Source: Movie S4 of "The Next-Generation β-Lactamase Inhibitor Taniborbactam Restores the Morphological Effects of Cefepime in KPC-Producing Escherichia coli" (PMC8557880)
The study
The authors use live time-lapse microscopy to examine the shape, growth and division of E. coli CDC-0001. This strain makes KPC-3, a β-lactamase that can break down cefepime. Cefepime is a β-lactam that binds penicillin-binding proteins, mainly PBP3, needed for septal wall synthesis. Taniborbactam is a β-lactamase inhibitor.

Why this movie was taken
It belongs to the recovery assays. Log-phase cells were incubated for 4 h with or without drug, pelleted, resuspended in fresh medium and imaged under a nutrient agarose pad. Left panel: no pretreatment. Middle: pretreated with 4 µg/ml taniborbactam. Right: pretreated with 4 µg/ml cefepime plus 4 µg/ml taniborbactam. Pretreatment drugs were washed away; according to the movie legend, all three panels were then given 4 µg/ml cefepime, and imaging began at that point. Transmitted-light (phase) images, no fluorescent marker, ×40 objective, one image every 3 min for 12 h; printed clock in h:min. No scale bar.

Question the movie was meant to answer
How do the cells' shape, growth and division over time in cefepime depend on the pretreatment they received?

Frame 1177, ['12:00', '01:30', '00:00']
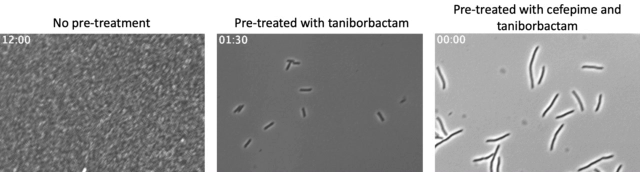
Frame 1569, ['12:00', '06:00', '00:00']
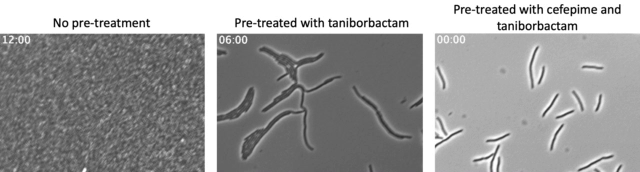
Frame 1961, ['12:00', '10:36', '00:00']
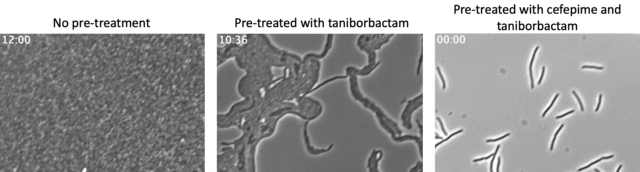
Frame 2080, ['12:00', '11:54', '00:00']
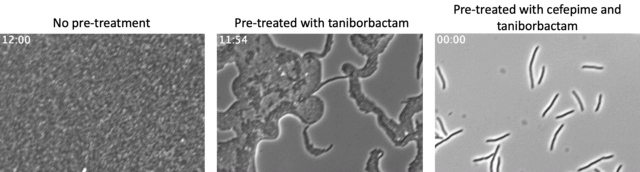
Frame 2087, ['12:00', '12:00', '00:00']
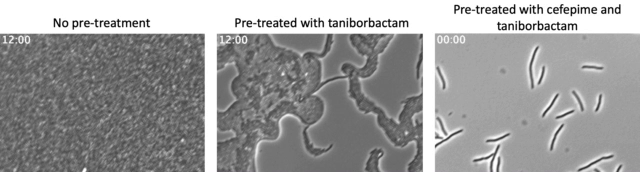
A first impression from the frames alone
The more heavily pretreated population returns to short rods more decisively than the taniborbactam-only population. Seen: the double-pretreated filaments are mostly smooth at 02:42, break up widely by 03:45-04:09, and are sheets of short rods by 05:48-06:51. Taniborbactam-only cells start as normal short rods, yet several become long strands. At 06:00 they are still strands and loose bundles, and some thin strands persist to 12:00. Both groups had the same taniborbactam dose and then the same cefepime. Residual inhibitor alone would therefore predict similar timing, or slower recovery in the doubly treated cells. Inference: the roughly sevenfold larger starting biomass may have cleared cefepime collectively. Alternatively, 4 h of earlier cefepime exposure may have primed the cells, through an envelope stress response, more KPC-3 or PBP3, or loss of the most sensitive cells. The notes treat the two delays separately and do not state this paradox.

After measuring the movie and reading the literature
Filaments recover together; inhibitor-only cells recover patchily
In one field per condition, bacteria made long by earlier cefepime plus inhibitor broke up into short rods at about the same time, whereas inhibitor-only cells first divided at scattered times, some earlier and some later, and stayed in strands; cell density, or whether cefepime was really present, could explain this.

What is untested comes first. Nobody measured cefepime in the pads or matched cell density, and there is one field per condition. The cause of the contrast is therefore inference.

The contrast itself is visible. E. coli pretreated with cefepime and taniborbactam start as filaments, break up at 03:15-04:09 and are sheets of short rods by 05:48-06:51. Cells pretreated with the inhibitor alone are strands and bundles at 06:06, with thin strands left at 12:00. An attempt to put a number on this at equal coverage failed: thin-run lengths overlap (73-75 px against 49-81 px).

The timing paradox does not hold. Of 8 traceable filaments in the right panel, 7 first divide at about 3.0-4.0 h and one is hidden; the crowded lower clusters look earlier but cannot be counted. Of 8 middle cells, 3 divide by about 2.4 h, 2 between 1.5 and 3.3 h, 2 at 4.2-4.8 h and 1 not clearly before 5.4 h. The paper gives about 3.5 h and about 4 h, the latter with a large spread. Residual inhibitor predicts similar onset, and onset is similar. The difference lies in synchrony and in the shape of the offspring.

The strand shape has an ordinary precedent: three cells in 8 ug/ml cefepime with no inhibitor (Movie S2) make the same bundles. It therefore needs no inhibitor history. Sparse cells at 4 ug/ml in that movie make separate long rods, so low density alone is not enough. The simplest inference is that right-panel cells met less effective cefepime. Either their 7.9-fold greater area cleared it, or the pad held little or none. The Results mention adding cefepime only for the taniborbactam-only assay, while the movie legend says both received it. The movie cannot settle this. Filaments may also cut at many sites at once when PBP3 is freed (inference).

Priming has no direct support. Area in the right panel grows at 0.086/h over the first 2 h, against 0.299/h in the middle and 0.50-0.58/h under continuous cefepime-taniborbactam in Movie S1. This slow start is not described in the paper; damage, wash or temperature could cause it.

Filaments of beta-lactamase producers returning to rods, and density-dependent rescue, are known (PMC4367913, PMC4547850, PMC10128016). What is left as new is a side-by-side contrast confounded by density, starting form and possibly drug, of low interest until a matched-density test with confirmed cefepime is done.

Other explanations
1. Pre-assembled division capacity: a multi-nucleoid filament needs only active PBP3 to cut at many sites. For: 7 of 8 countable filaments first divide within about 1 h of each other, after less than one area doubling (0.0371 to 0.0682 at 3.5 h); polar first divisions 89% in the paper. Against: does not explain why middle descendants stay long. About 15% as sole cause.
2. Priming by cefepime or loss of the most sensitive cells. No marker or assay; the slow growth in the first 2 h (0.086/h) looks like damage or lag. No widespread lysis was noticed in the right panel, but it was not counted. About 7%.
3. Pad, focus or field choice: early widths match (area per skeleton pixel 2.7-3.3 in both), so scale is not the cause; one field leaves sampling open. About 3%.

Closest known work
Nearest: PMC8557880 (source, opened): same cells, both delays given, Fig 5A shows the strands. Left as new: only the side-by-side contrast in synchrony and later shape, from one field each, and the right panel's slow first 2 h.
PMC4367913 (opened, passages): CTX-M-1 E. coli filament first in cefotaxime, then normal-sized cells dominate in exponential growth. Same: filament-to-rod return of a beta-lactamase producer. Differs: no inhibitor or pretreatment.
PMC4547850 (opened, passages): resistance by hydrolysis depends on cell density; isolated cells above the single-cell MIC filament on agar. Same: density logic. Differs: TEM variants, no inhibitor.
PMC10128016 (opened, passages): collective clearance model. Differs: survival, not shape.
PMC7082316 (search opening only). No search result paired inhibitor-only with inhibitor-plus-drug pretreatment under the microscope.

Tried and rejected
Longest thin run at matched coverage: overlaps between panels, so it does not support the shape contrast at equal coverage. Tip counts and area per skeleton pixel: confounded by merging. Scale mismatch between panels: rejected, early widths alike. Panels frozen while others play: each panel's own clock was used. Claim that the right panel starts dividing first: rejected (3 to 5 of 8 middle cells are earlier, 3 of 8 later) and not in the paper's onset times. Low density alone as the cause of strands: weakened by S2 at 4 ug/ml.

